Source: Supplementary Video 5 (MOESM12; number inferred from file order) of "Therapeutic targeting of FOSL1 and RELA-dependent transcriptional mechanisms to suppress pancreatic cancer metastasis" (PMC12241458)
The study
The authors treat human pancreatic ductal adenocarcinoma cell lines in culture with the growth factor EGF, the inflammatory cytokine TNFα, both, or vehicle, and use automated single-cell tracking to measure migration speed.

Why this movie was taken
It is the vehicle control for the L3.6pl line; companion movies show the same line with EGF, TNFα or both. One field, one panel, 97 frames. Bright round objects on a black background are the tracked cell signal; the available text does not name the label or say whether it is nuclear. Coloured outlines and thin lines appear to be the tracking software's overlay (object contours and trajectories), with colours probably marking track identity, not a biological reporter. For AsPC-1 cells the paper states imaging every 15 min over 48 h at 10x; 97 frames do not fit both figures, so the interval and duration here are uncertain. No clock or scale bar is visible.

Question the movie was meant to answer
How do L3.6pl cells move and arrange themselves over time without added EGF or TNFα, as a baseline for comparison?

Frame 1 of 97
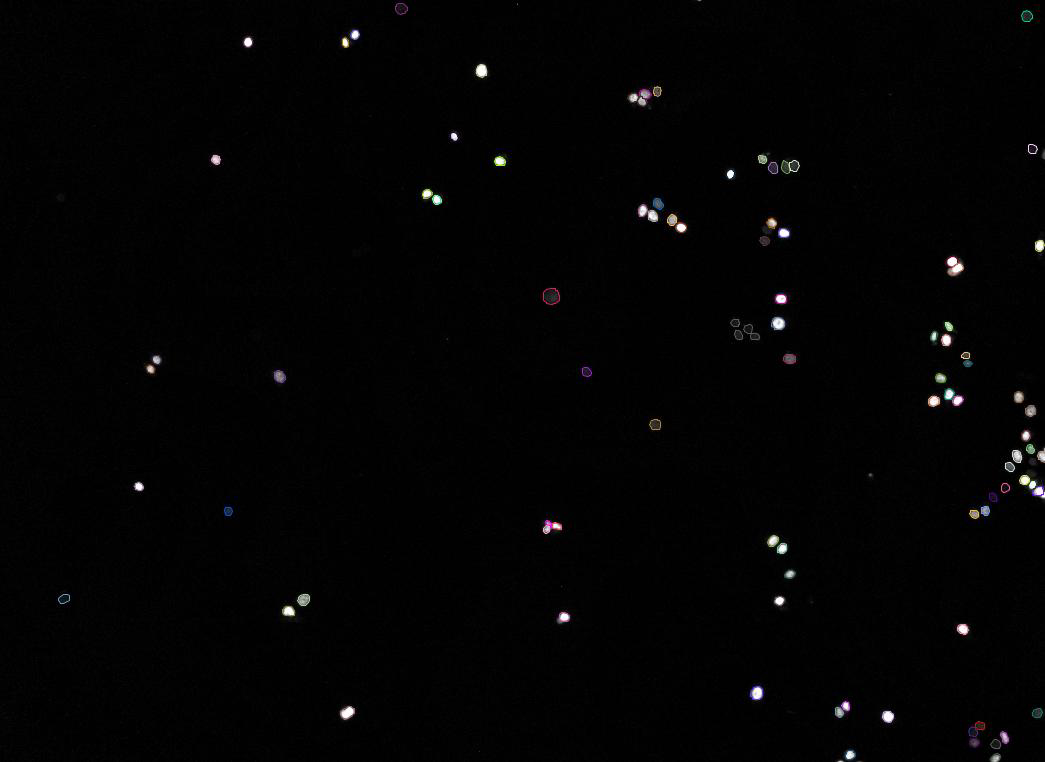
L3.6pl cells are a metastatic variant of a human pancreatic cancer line, selected in mice for spread from pancreas to liver. They are epithelial and tend to grow as adherent islands. Such a cell moves by pushing out actin-driven protrusions, gripping the substrate through integrins and contracting its rear with myosin, while cadherin junctions hold it to its neighbours. In many carcinoma cells EGF receptor signalling speeds this cycle and loosens junctions, and TNFα, acting through NF-κB, can add to it. Here neither factor is added, so the movie probes the motility the cells sustain by themselves, through oncogenic signalling, serum if present, and any ligands they secrete.

At the start the cells are sparsely and unevenly settled, as singles, pairs and small groups of three to five, with a denser population along one side of the field. The compact, round-to-oval signals are probably nuclei, since grouped neighbours often keep small gaps that unlabelled cytoplasm could fill; if so, protrusions and junctions are invisible here. Label level varies widely between cells. One group of four is uniformly dim, perhaps sisters from one founder, although close pairs and groups could equally reflect seeding together or adhesion. A single frame cannot show speed or direction.

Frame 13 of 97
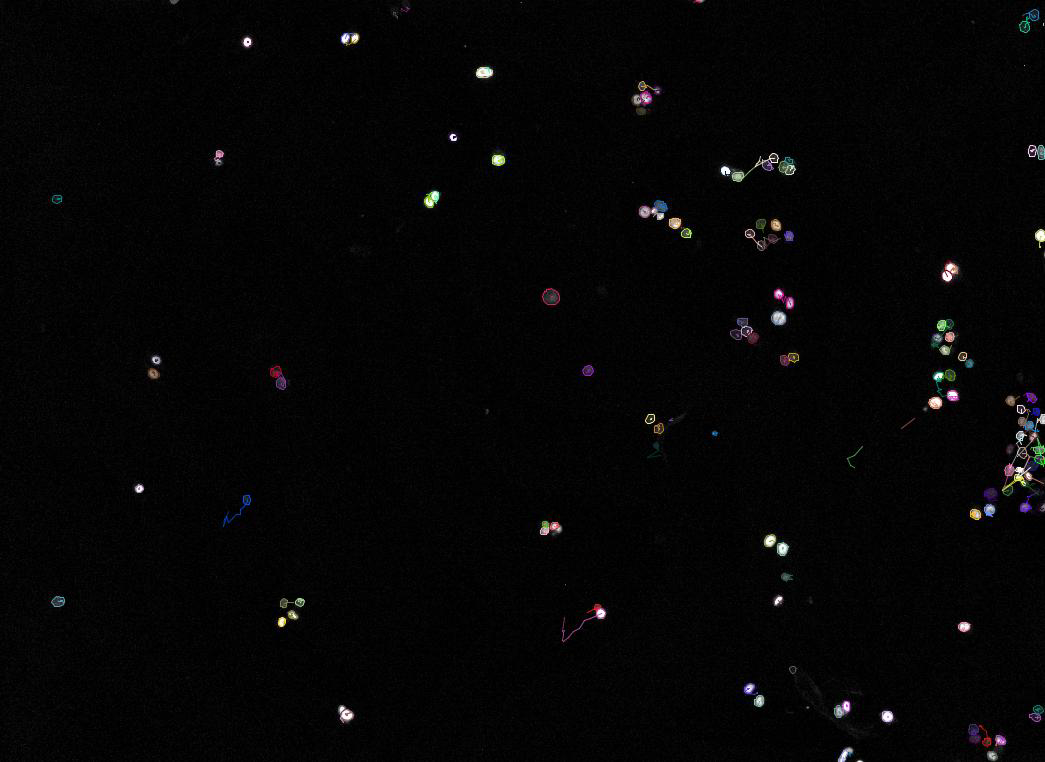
Without added EGF or TNFα, the L3.6pl cells mainly proliferate in place. Several isolated signals become close pairs, and a two-cell group low in the field becomes four. One bright cell above the dim foursome shows the sequence: its signal narrows, splits into two small compact bodies, then separates slightly. That fits chromosomes condensing and segregating, which strengthens the nuclear-label reading, probably chromatin-bound. Daughters stay within about a nuclear diameter or two, so division itself is building islands, probably helped by retained cadherin adhesion, though junctions are unseen.

Most nuclei barely shift, but motility is uneven. One bright nucleus with a much dimmer body attached to it from the start travels several nuclear diameters with a sharp turn. The two swing around each other but never part, so this is a moving doublet or a cell carrying a fragment. A dim solitary cell creeps away from its start, and one cell leaves the end of a row to settle beside a bright neighbour. Crawling without added factors could do this, with serum or self-made ligands sustaining the motors, but a loosely attached doublet could also be carried passively. Long straight tracks in the crowded side may be identity swaps after divisions, so they are weak evidence of fast migration.

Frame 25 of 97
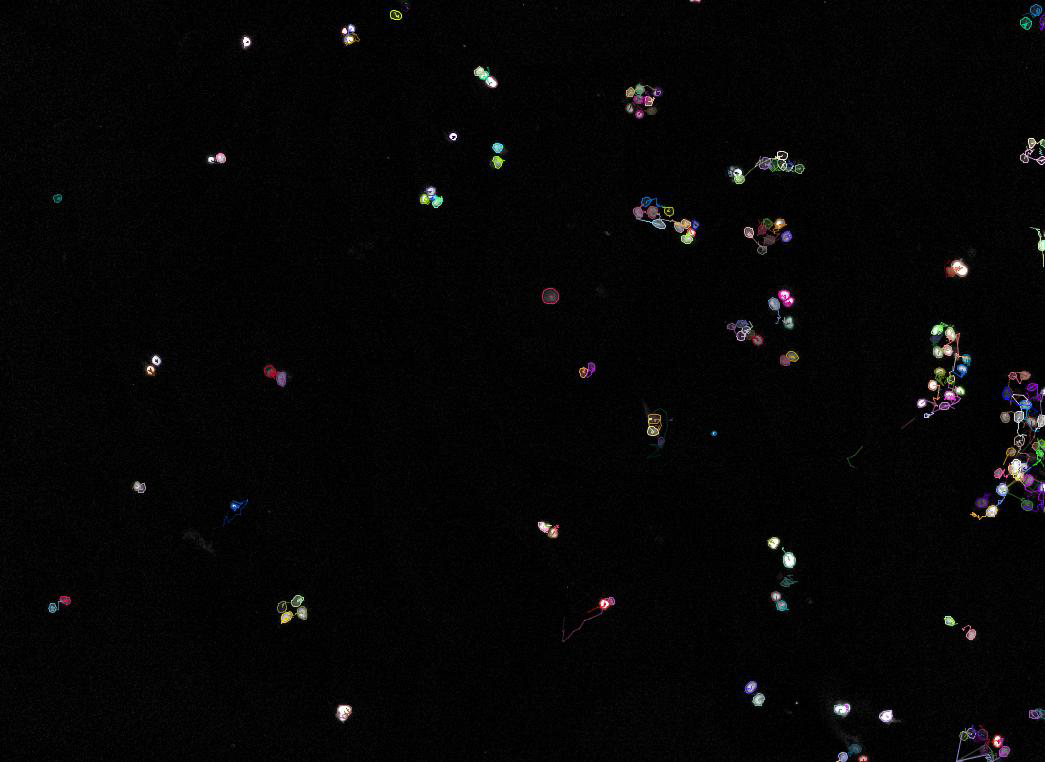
Without added EGF or TNFα, the L3.6pl cells keep dividing, so their islands grow mainly from within. At least five lone nuclei become pairs, and the uppermost cluster grows from about five nuclei to about eight. A large, bright nucleus beneath a bright pair splits into two smaller ones, which settle at slightly different distances from that pair, so daughters adjust position after division. One newly divided pair in the sparse area near the crowded side separates by about two nuclear diameters, then largely stops.

Local movement also tidies the islands. The loose foursome low in the field closes into a compact square, and two subgroups beside the crowded side become a nearly continuous column. Cadherin adhesion and cortical tension could do this, though neither is visible.

Solitary migration remains limited. The bright doublet advances by less than a nuclear diameter and then stays put, its dim companion still attached. The slow wanderer doubles back, giving little net displacement. Late in the interval it briefly resolves as two small bodies and starts to brighten, so it may have divided, but the two are too close together to be sure. Motility therefore persists, but with weak directional persistence.

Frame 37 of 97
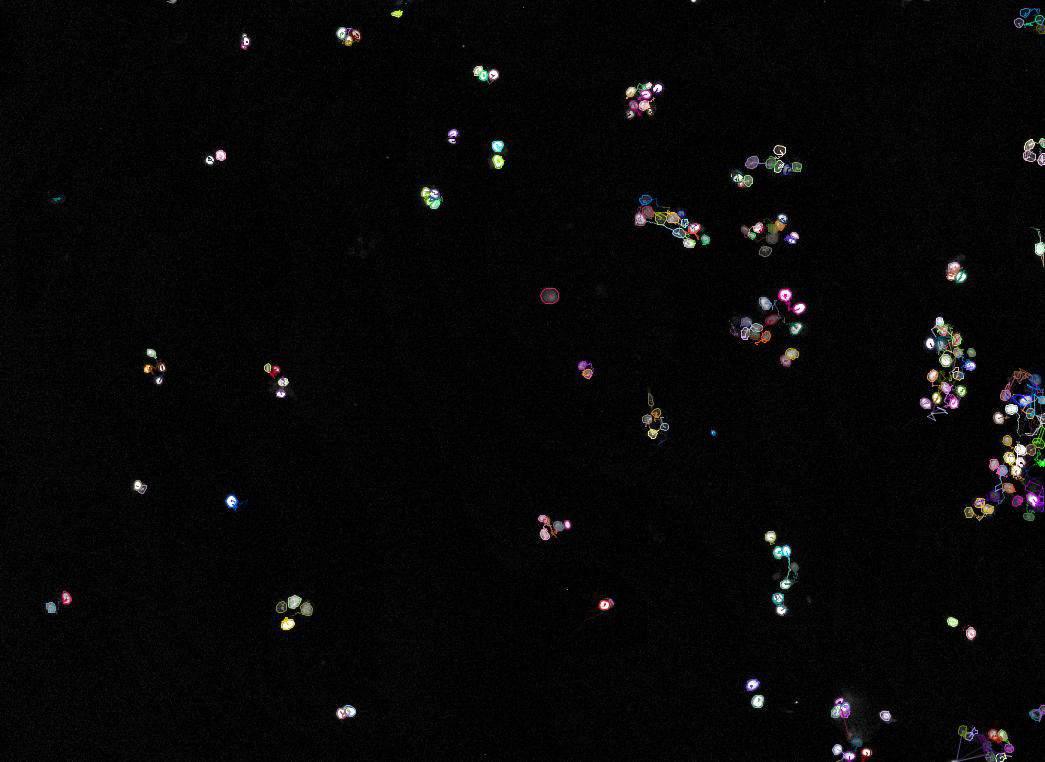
The unstimulated L3.6pl cells keep cycling, and several pairs now become foursomes, with both members dividing within this one interval. In the sparse area one pair passes through a three-nucleus stage, and in the next pair the lower nucleus turns compact and bright before it splits. If these are sisters, near-matched timing fits the strongly correlated cycle lengths of sister cells measured in a leukaemia line (PMC6303304). Basal growth signalling, probably from oncogenic KRAS, any serum or self-made ligands, evidently suffices for division.

Growth also joins neighbours. The elongated island near the crowded side fills its gap into a continuous band, and nuclei now occupy the space between two nearby clusters, through division plus short displacements. One bright pair there separates by about a nuclear diameter. The low foursome has not divided, and its square has loosened again, so its compaction was reversible.

Not every cell thrives. A very bright solitary cell near the field edge sheds small bodies beside its nucleus from about frame 25, without forming a lasting pair, which looks more like nuclear fragmentation in a dying cell than mitosis.

The bright doublet and the slow wanderer are almost stationary. The wanderer's label, however, rises at least sixfold, from very dim to near saturation, by label build-up or, if the label is a dye, by uptake into a damaged cell.

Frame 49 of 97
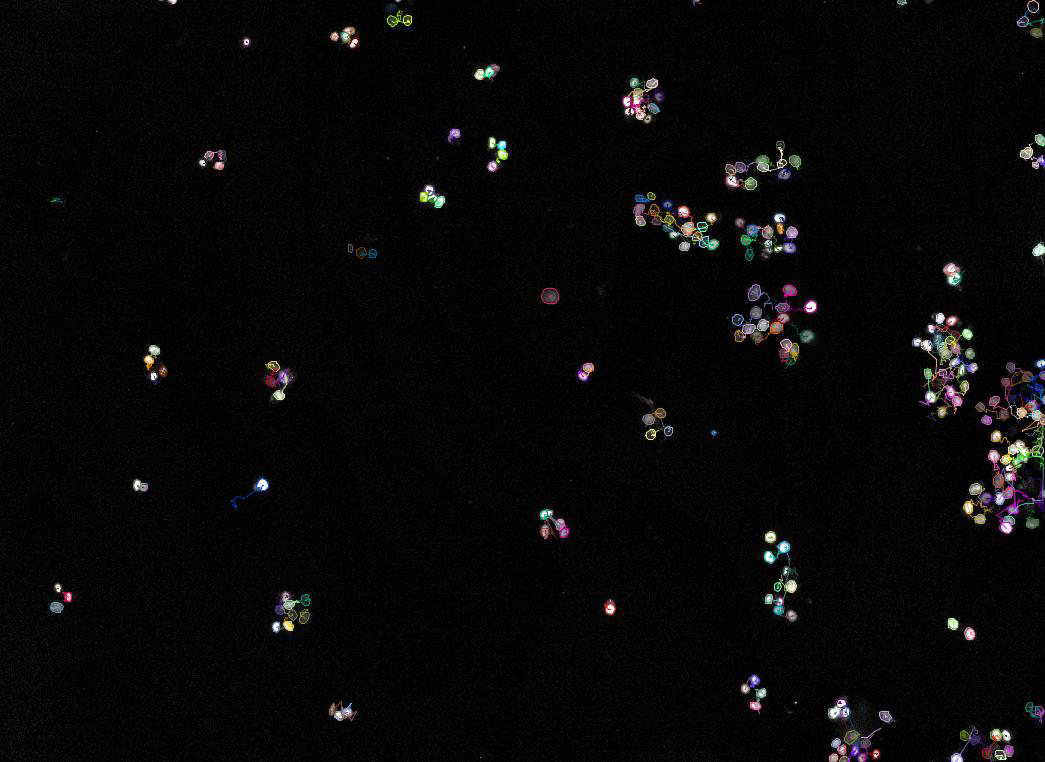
Another round of division is passing through the unstimulated L3.6pl cells, and it now reaches groups that had lagged. The low foursome that was quiet last time roughly doubles, some thirty frames after it formed, so it was between mitoses rather than arrested. At least three pairs become foursomes. Sister timing varies. One pair in the central cluster, seen to arise from a single nucleus at frames 5 to 6, divides almost simultaneously into four compact bodies at frame 40, giving a cycle of about 35 frames. A pair near the sparse edge reaches just three nuclei, and a pair below the crowded side does not divide.

In the central cluster, a bright peripheral nucleus splits into two adjacent nuclei, which then move apart to about one and a half nuclear diameters. Daughters probably respread and pull on the substrate as they leave mitosis, so division loosens the island even as it adds cells. Nuclei also move into the gap beside the crowded population, narrowing it.

The earlier slow wanderer, now very bright, travels about three nuclear diameters early in the interval, then nearly stops, and a much dimmer body appears at its rear. This burst and pause supports episodic displacement, whether by crawling or by drift. The fragmented cell near the field edge loses its side bodies and fades, which strengthens the reading of cell death. Most other isolated cells stay put, so the baseline remains division-driven growth with little dispersal.

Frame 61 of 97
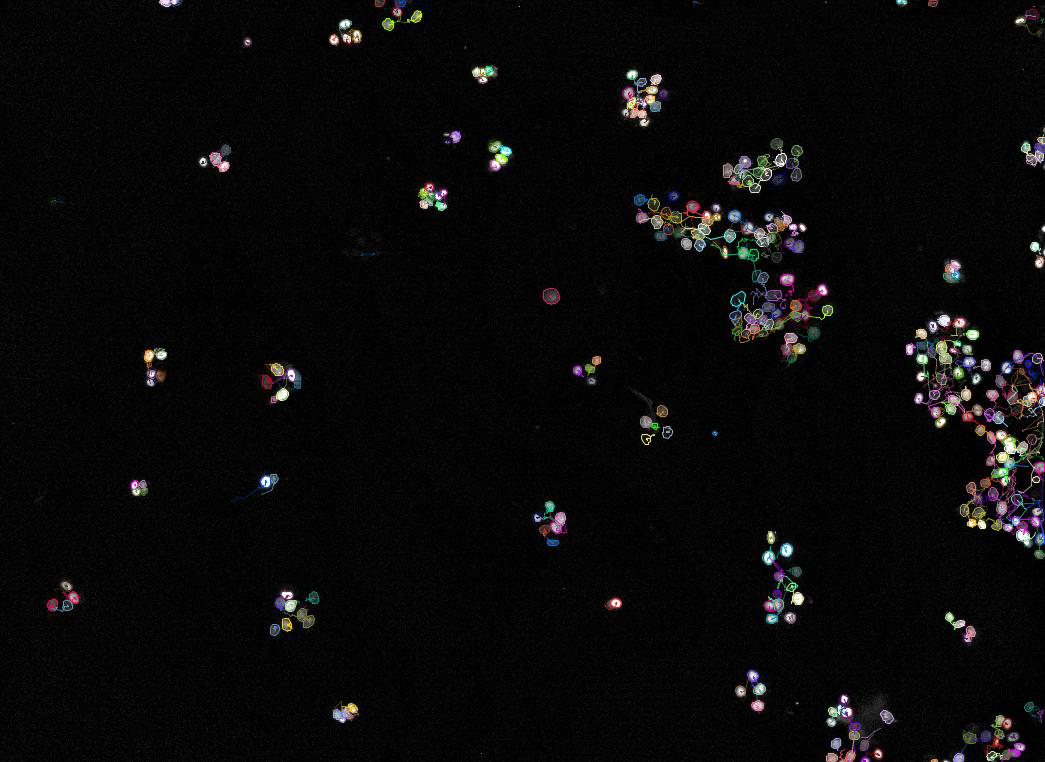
The unstimulated L3.6pl islands are now merging, as continued division and short displacements bring their edges together. The elongated band joins its neighbouring cluster, and nuclei nearly bridge the gap to the larger cluster below. Beside the crowded side, nuclei start occupying the space between the column and the main population midway through the interval, and a chain of nuclei then links them. Without visible membranes, I can't say whether new cadherin junctions connect these groups.

Sparse cells keep cycling too, and sisters often divide nearly together. Both nuclei of the central pair turn compact by frame 51 and four bodies are present at frame 52. The previously quiet pair below the crowded side also becomes four within two or three frames, and a compact pair near the opposite edge becomes four. The cell that made the burst keeps its dim companion, which shifts from its trailing to its leading side. Their very unequal label argues against a division just now.

Not every cell takes part: one large, faint nucleus, about 1.4 times the usual diameter, neither divides nor moves, perhaps polyploid or arrested. One very dim group slips out of tracking, but faint nuclei remain there, about six to eight, so weak label rather than loss of cells explains the gap.

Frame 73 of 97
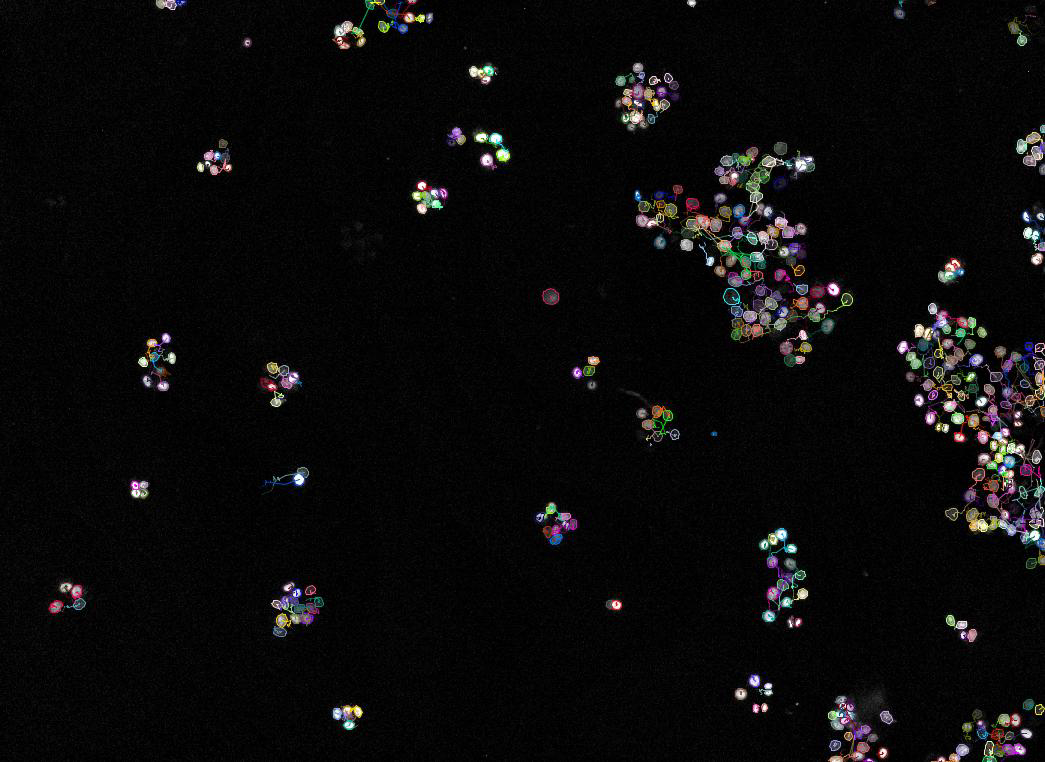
The unstimulated L3.6pl islands are coalescing into a larger sheet, as division and short displacements fill the spaces between them. Beside the crowded side, nuclei first appear between the uppermost cluster and the band, then occupy more of the gap below, leaving three groups joined as one mass. The long straight track across the upper gap appears abruptly, so it is probably an identity swap rather than a cell crossing.

Division continues unevenly. One sparse foursome grows to about seven nuclei. In another, two nuclei split into small, bright pairs at the very end, consistent with loosely synchronized mitoses. Several foursomes and the large faint nucleus stay unchanged. The very dim group also proliferates: it approaches ten faint nuclei, against about six some thirty frames earlier, so a low label level does not mark a quiescent or lost colony.

The mobile pair near the sparse edge waits through most of the interval, then moves together about two and a half nuclear diameters in two frames, perhaps held by adhesion. It heads the same general way as its earlier burst. Displacement therefore remains episodic, and a repeated direction leaves passive drift as open as crawling.

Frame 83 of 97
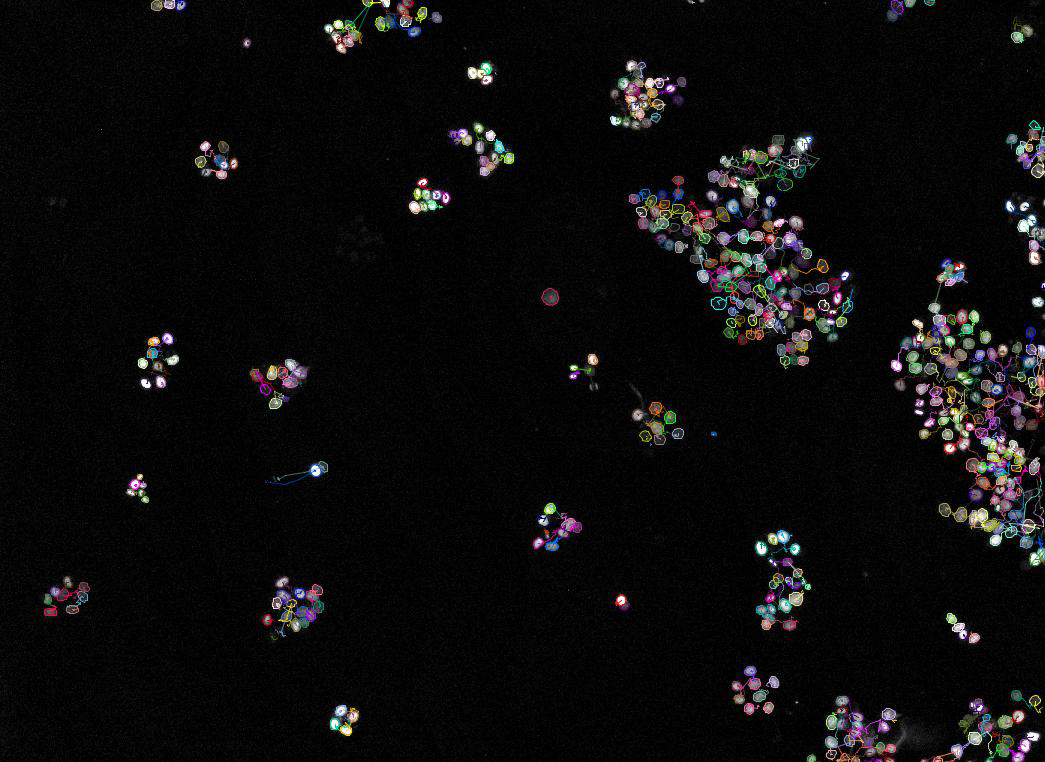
The unstimulated L3.6pl cells keep dividing, and quiet groups re-enter the cycle on their own schedules. The foursome with two nuclei caught splitting last time quickly reaches about eight, and its nuclei then sit spaced in an open ring. That fits daughters flattening and respreading after mitosis, when regained traction can push neighbours outward. Another foursome at the sparse edge roughly doubles midway through, while the compact square beside it starts to show smaller, bright bodies only at the end. That square formed from a pair around frame 52, so this is its next round of mitosis, about thirty frames later: an ordinary cycle rather than an arrest or a delay. The large faint nucleus remains unchanged.

The merged mass thickens and its lower flanks fill out, but clear space still separates it from the crowded side. In the sparse area, an arc and a neighbouring pair gain nuclei and nearly join.

The mobile pair advances a little over one nuclear diameter early, then stops, still together. The straight track reaching a small outlying cluster appears abruptly and is probably an identity swap, not migration.

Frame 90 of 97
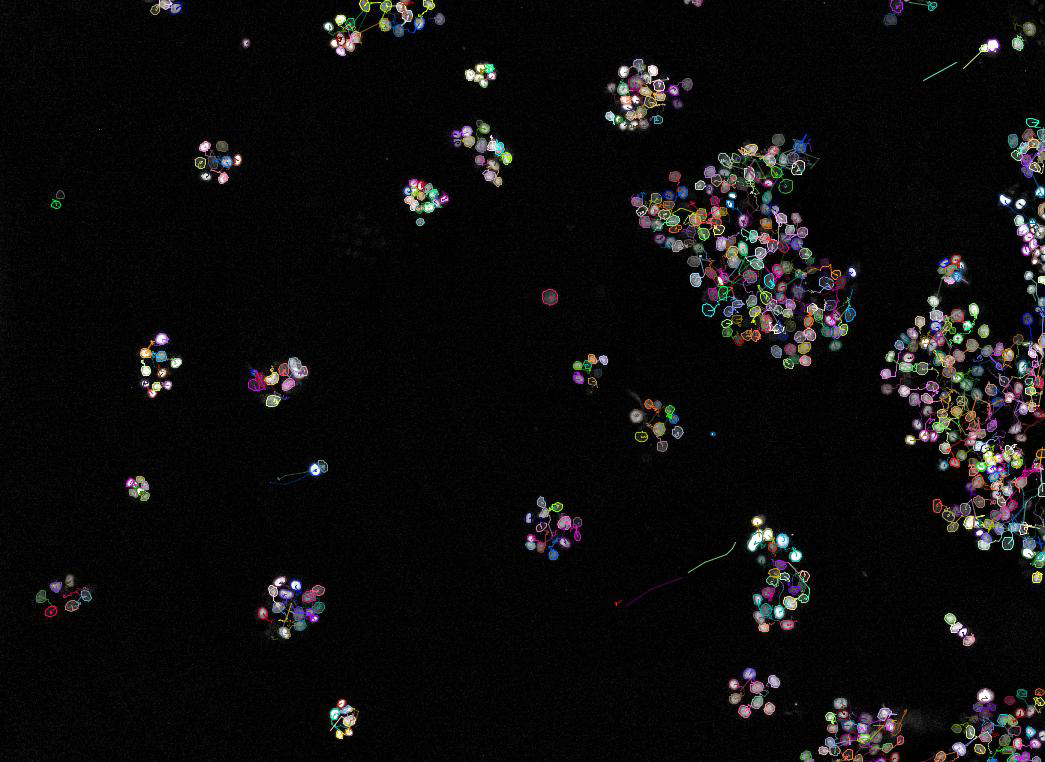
Two L3.6pl cells now cover ground far faster than anything earlier in the movie. The bright doublet that travelled early and then sat almost still leaves its spot and travels about eleven nuclear diameters towards the arc-shaped island, its dim companion still attached. It covers up to about three diameters between frames, then slows sharply as it nears the edge. It can't be followed separately at the end; it probably joined the island. Its nucleus is visible along the way, so this is real displacement despite the change of track. A second bright cell, with a small bright body beside it, detaches from the merged mass's upper tip and goes even faster, covering nearly twenty diameters in nearly the same direction. The shared direction, overlapping timing and compact form favour drift of rounded, weakly attached cells over a burst of crawling, though neither can be excluded. Neither cell is good evidence of EGF-independent migration.

Elsewhere, division continues. The island near the upper sparse groups, already about eight nuclei, increases to roughly fourteen, and a group below the mass shows small bright bodies, then extra nuclei. The mobile pair and large faint nucleus stay put.

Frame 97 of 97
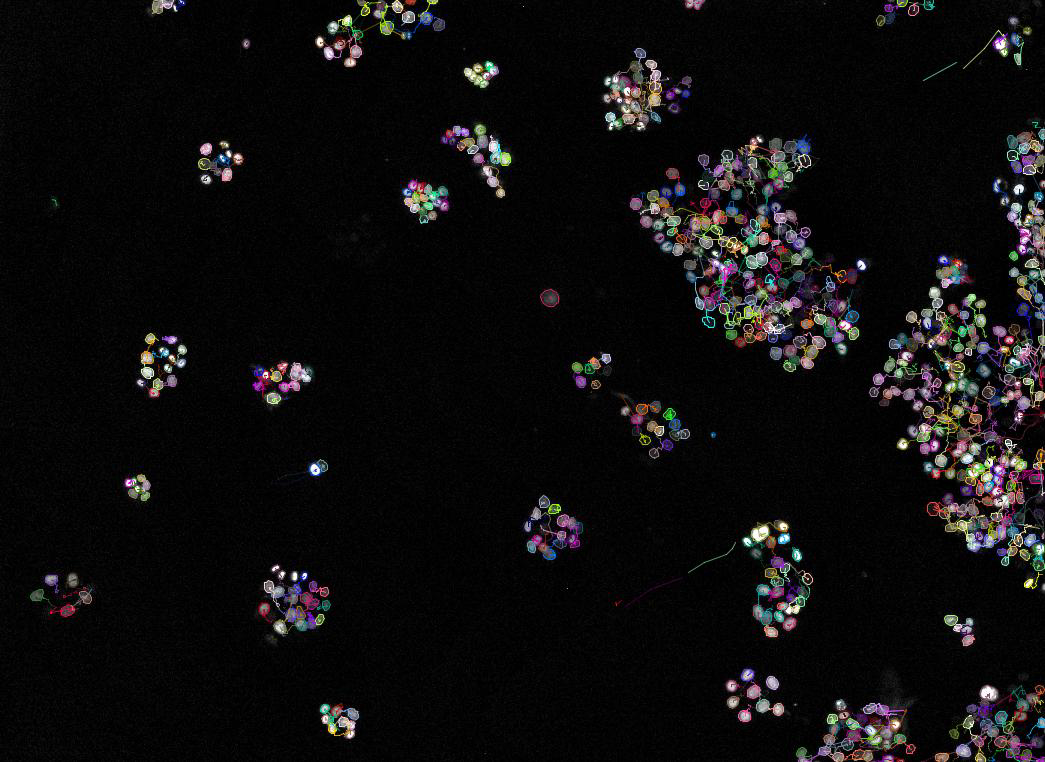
The unstimulated L3.6pl cells end the movie still cycling, so growth has not obviously stalled even as the islands enlarge. In the group below the merged mass, a bright compact body appears midway and extra nuclei follow. Small bright bodies, probably mitotic, form late in the large island near the lower edge and in the elongated group above the compact sparse island.

The second fast cell slows and stops beside a small group near the corner, adding one or two nuclear diameters at most. Crawling until contact or passive drift followed by attachment both remain possible. The mobile pair and large faint nucleus stay put. A dim sparse pair drops out of tracking, probably through weak signal, although death is possible.

The crowded side and merged mass edge slightly closer, but clear space still separates them. The baseline is therefore cohesive, division-driven expansion with episodic solitary movement and little scattering. Whether EGF or TNFα changes that balance needs the companion movies.

